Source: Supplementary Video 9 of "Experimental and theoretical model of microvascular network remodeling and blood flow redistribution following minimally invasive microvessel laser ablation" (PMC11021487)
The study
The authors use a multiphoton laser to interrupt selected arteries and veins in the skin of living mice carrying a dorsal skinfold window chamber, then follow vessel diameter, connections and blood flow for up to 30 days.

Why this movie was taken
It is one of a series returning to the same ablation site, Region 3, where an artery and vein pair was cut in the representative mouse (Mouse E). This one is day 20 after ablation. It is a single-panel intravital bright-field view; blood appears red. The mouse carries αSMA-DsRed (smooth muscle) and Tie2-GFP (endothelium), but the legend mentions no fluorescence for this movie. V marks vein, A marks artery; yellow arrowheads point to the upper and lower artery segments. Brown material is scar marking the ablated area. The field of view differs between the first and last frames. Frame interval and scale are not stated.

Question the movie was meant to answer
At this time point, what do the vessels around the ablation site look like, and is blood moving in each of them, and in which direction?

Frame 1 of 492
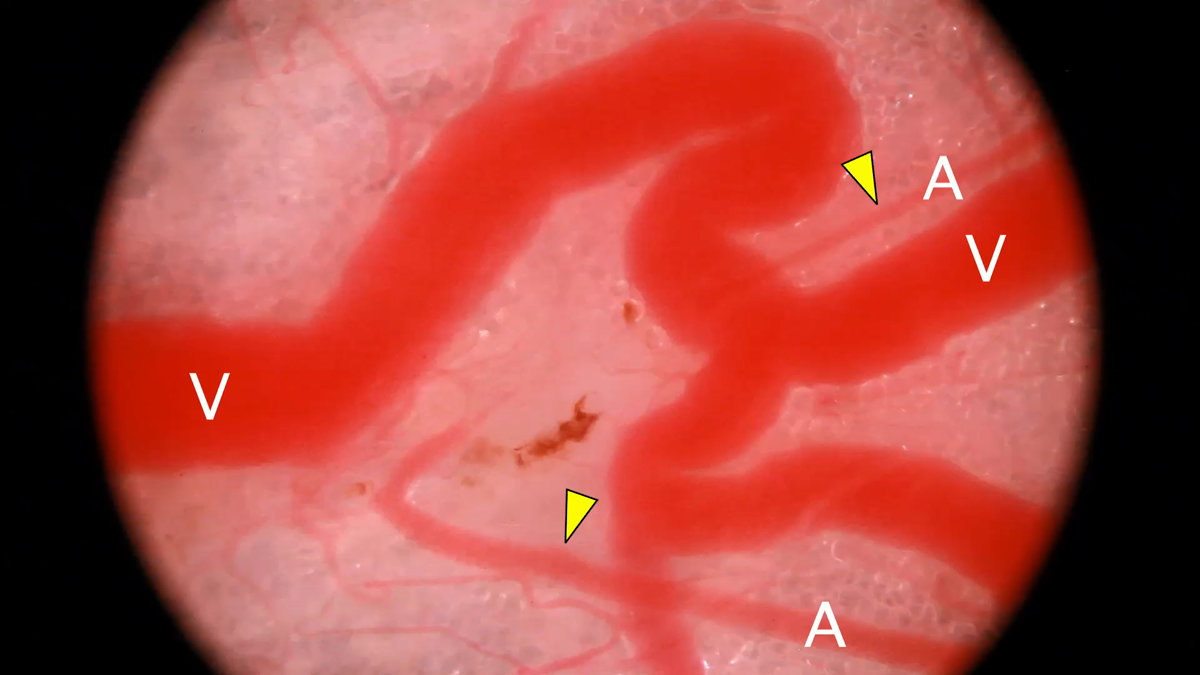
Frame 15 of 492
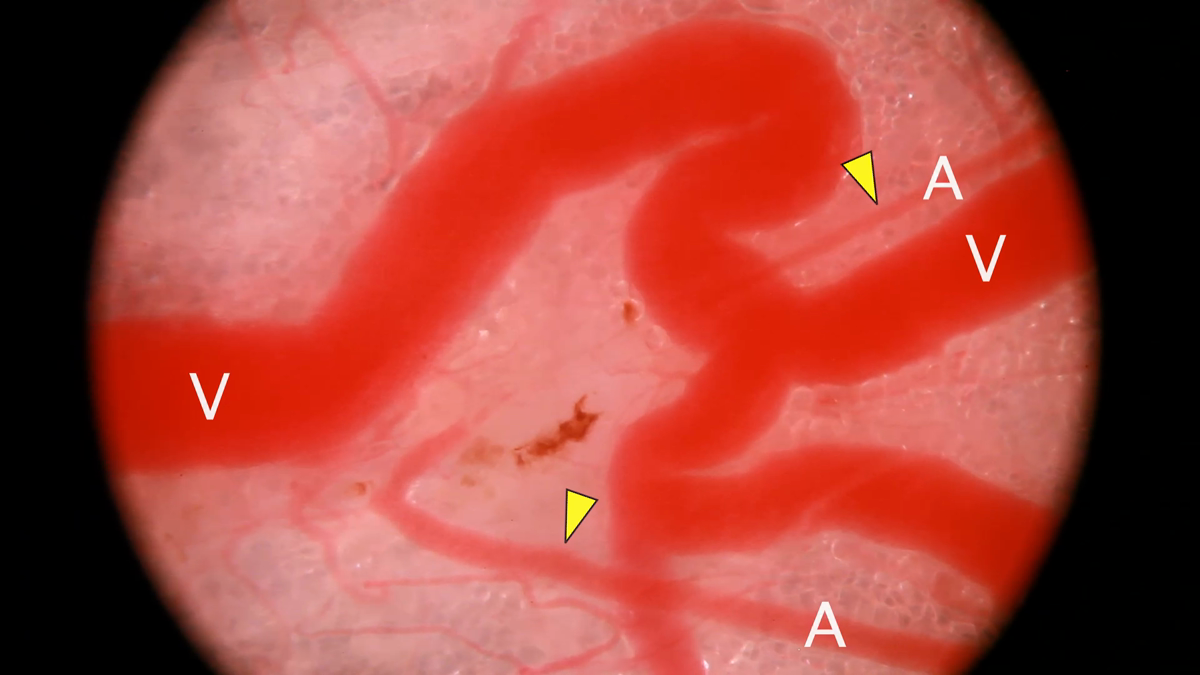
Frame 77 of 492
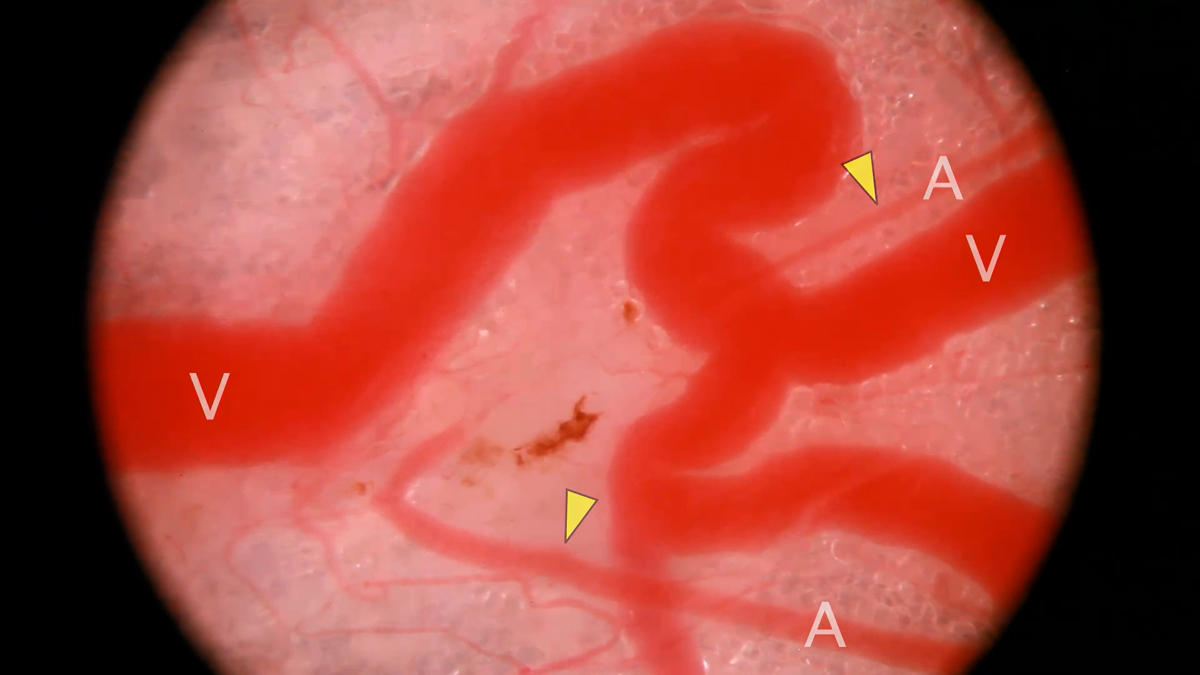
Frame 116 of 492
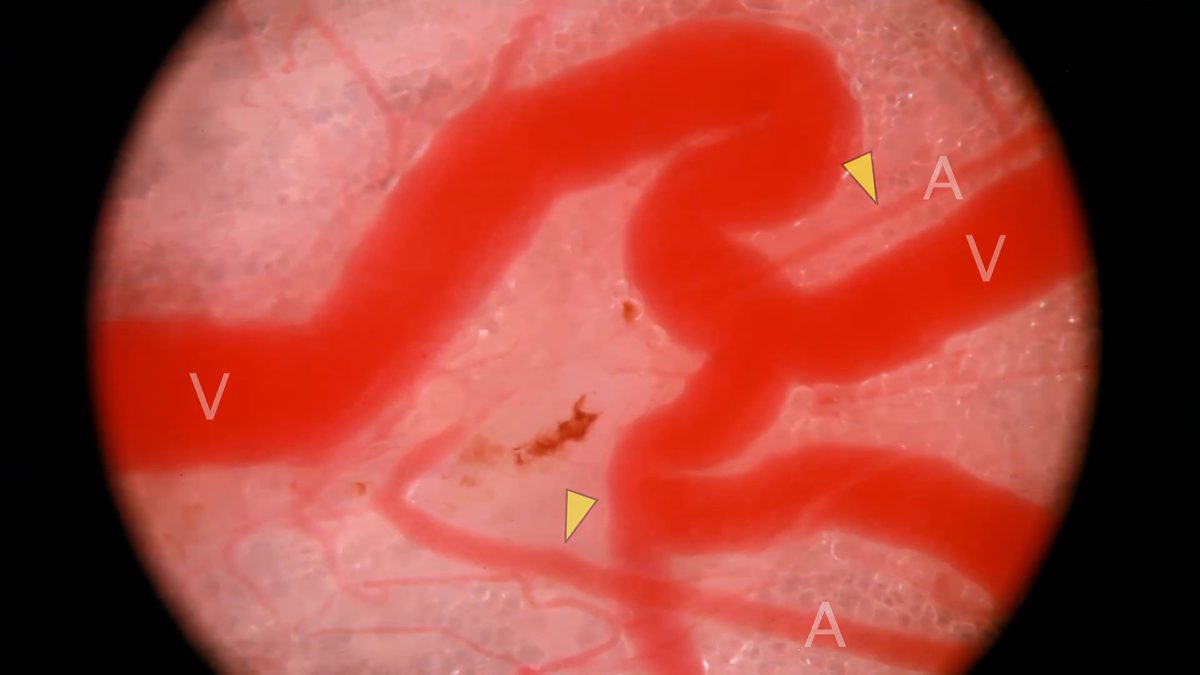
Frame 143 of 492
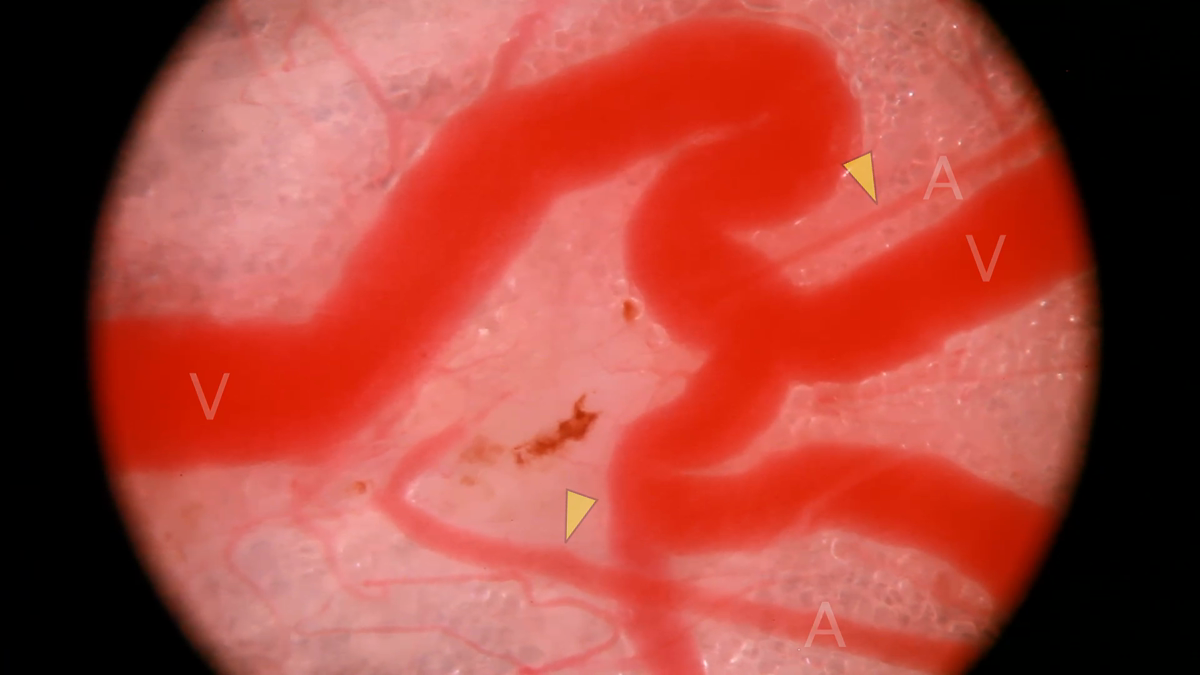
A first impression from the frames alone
The upper artery carries fast flow to the vein, but no vessel of matching calibre leaves on the other side. Seen: the upper artery reaches the venous bend and a faint track continues onto the vein. The notes record flow toward the bend, with texture moving about twice as far per frame as in the lower artery. The pale wound tissue beyond the bend is clear enough to show fine strands, yet no vessel of similar width emerges there. Inference: sustained fast flow needs a low-resistance outlet. The artery may divide over the vein, dive out of focus, or open into the vein as an arteriovenous shunt. The track favours a crossing but does not exclude a junction on the vein's near wall. A shunt could also add flow to the venous detour.

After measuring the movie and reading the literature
Artery crosses the vein and breaks into capillaries
In one healing wound in one mouse, the artery that seems to end at the bent vein most likely crosses it and splits into tiny vessels, as the paper's own blood-flow scan shows, so no direct artery-to-vein opening is needed.

The outlet of this artery on day 20 could not be tested directly: there is no tracer or depth stack, and no motion could be followed where its track passes over the vein. What follows rests on one site in one mouse, seen at several dates.

The first reader saw an artery carrying quick flow to a bent vein, nothing of equal size leaving beyond it, and asked whether it might open into the vein. The flow is real. In three of three tracks within the artery, and three of three thirds of the recording, texture moves toward the bend at roughly 6-8 pixels per frame, against about 3 in the lower artery. A simpler first analysis did not separate it from nearby tissue and neighbouring tracks carry some signal, so direction is firmer than speed. No matching vessel is visible beyond the vein; averaging 230 frames shows only faint strands.

The step to a low-resistance outlet is weaker. The artery's profile is about half as wide as the lower one's, so it may carry only around half the volume. A bundle of fine vessels could take that.

Other dates point to crossing. Before ablation the artery already crossed the vein here. On day 14, OCT shows it passing the bend and fanning into perfused fine vessels. On day 23 the muscle label shows its walls crossing the vein. On day 30 its end lies past the vein rim, splitting into loops and twigs. A direct opening is unlikely, though a small side opening is not excluded.

The paper reports this: Region 3 flow returned through smaller vessels, seen by OCT at day 14, and its day-30 legend describes flow from the artery ends into capillaries. One supplement, MOESM1, was left unopened.

A loose end remains. The lower-artery hook also flows toward the gap, so the cut ends appear to feed it from both sides. Small vessels gather into a trunk entering the lower vein limb, and in one tributary on day 30 blood moves toward the vein. But on day 23 that tributary shows no steady progress with lag, a strand near the hook moves leftward, and the linking loop gives no dependable direction. A local artery-capillary-vein loop is therefore possible and unproven. Tracer injection with a depth stack, or red-cell tracking at a known frame rate, would decide it.

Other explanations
1. Artery opens directly into the vein at the bend (arteriovenous shunt): about 4%. For: visible ending on day 20; no motion traced over the vein. Against: Fig. 5b continuity on day 14, walls crossing on day 23, tip beyond the vein on day 30, pre-ablation crossing. A small side opening is untested.

2. Artery dives out of focus and continues as one full-sized vessel: about 3%. Against: OCT shows no such vessel on day 14; day-30 multiphoton shows an endothelial meshwork and thin smooth-muscle strand (Fig. 3D).

3. Dead-end stump without net flow: about 3%. For: day-6 stagnation in the legend; weak signal. Against: transport in 3 of 3 thirds and in 2 of 3 other movies.

4. Aliasing or compression sets the speed: low for direction, moderate for the number; not excluded.

5. Preferential artery-plexus-vein channel carrying much of the flow: compatible with the best explanation, about 25%, not measurable here.

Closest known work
PMC11021487 (source; the only paper opened): same vessel, same outlet into capillaries. What is left over: flow speeds in pixels, and a small trunk from the wound into the lower vein limb, neither seen in the parts read. PMC10775362 (preprint of the same work, search result, not opened): presumably the same data. PMC6128518 (search result, not opened): capillary-venular malformations, clinical lesions rather than healing vessels. PMC3454326 (search result, not opened): vessel enlargement in window chambers, no cut ends. Four searches gave no other case of a cut artery draining by a plexus into a nearby vein, which is too few to claim absence.

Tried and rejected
Simple kymograph against a neighbouring track: not discriminating, so offset tracks were used. Over-vein motion: none on day 20, at the null on day 23. Loop direction on days 23 and 30: inconsistent, not claimed. Day-30 upper artery: no clear transport. FWHM failed on days 6 and 23 because of the neighbouring vein, so no diameter time course. First stack load ran out of memory.

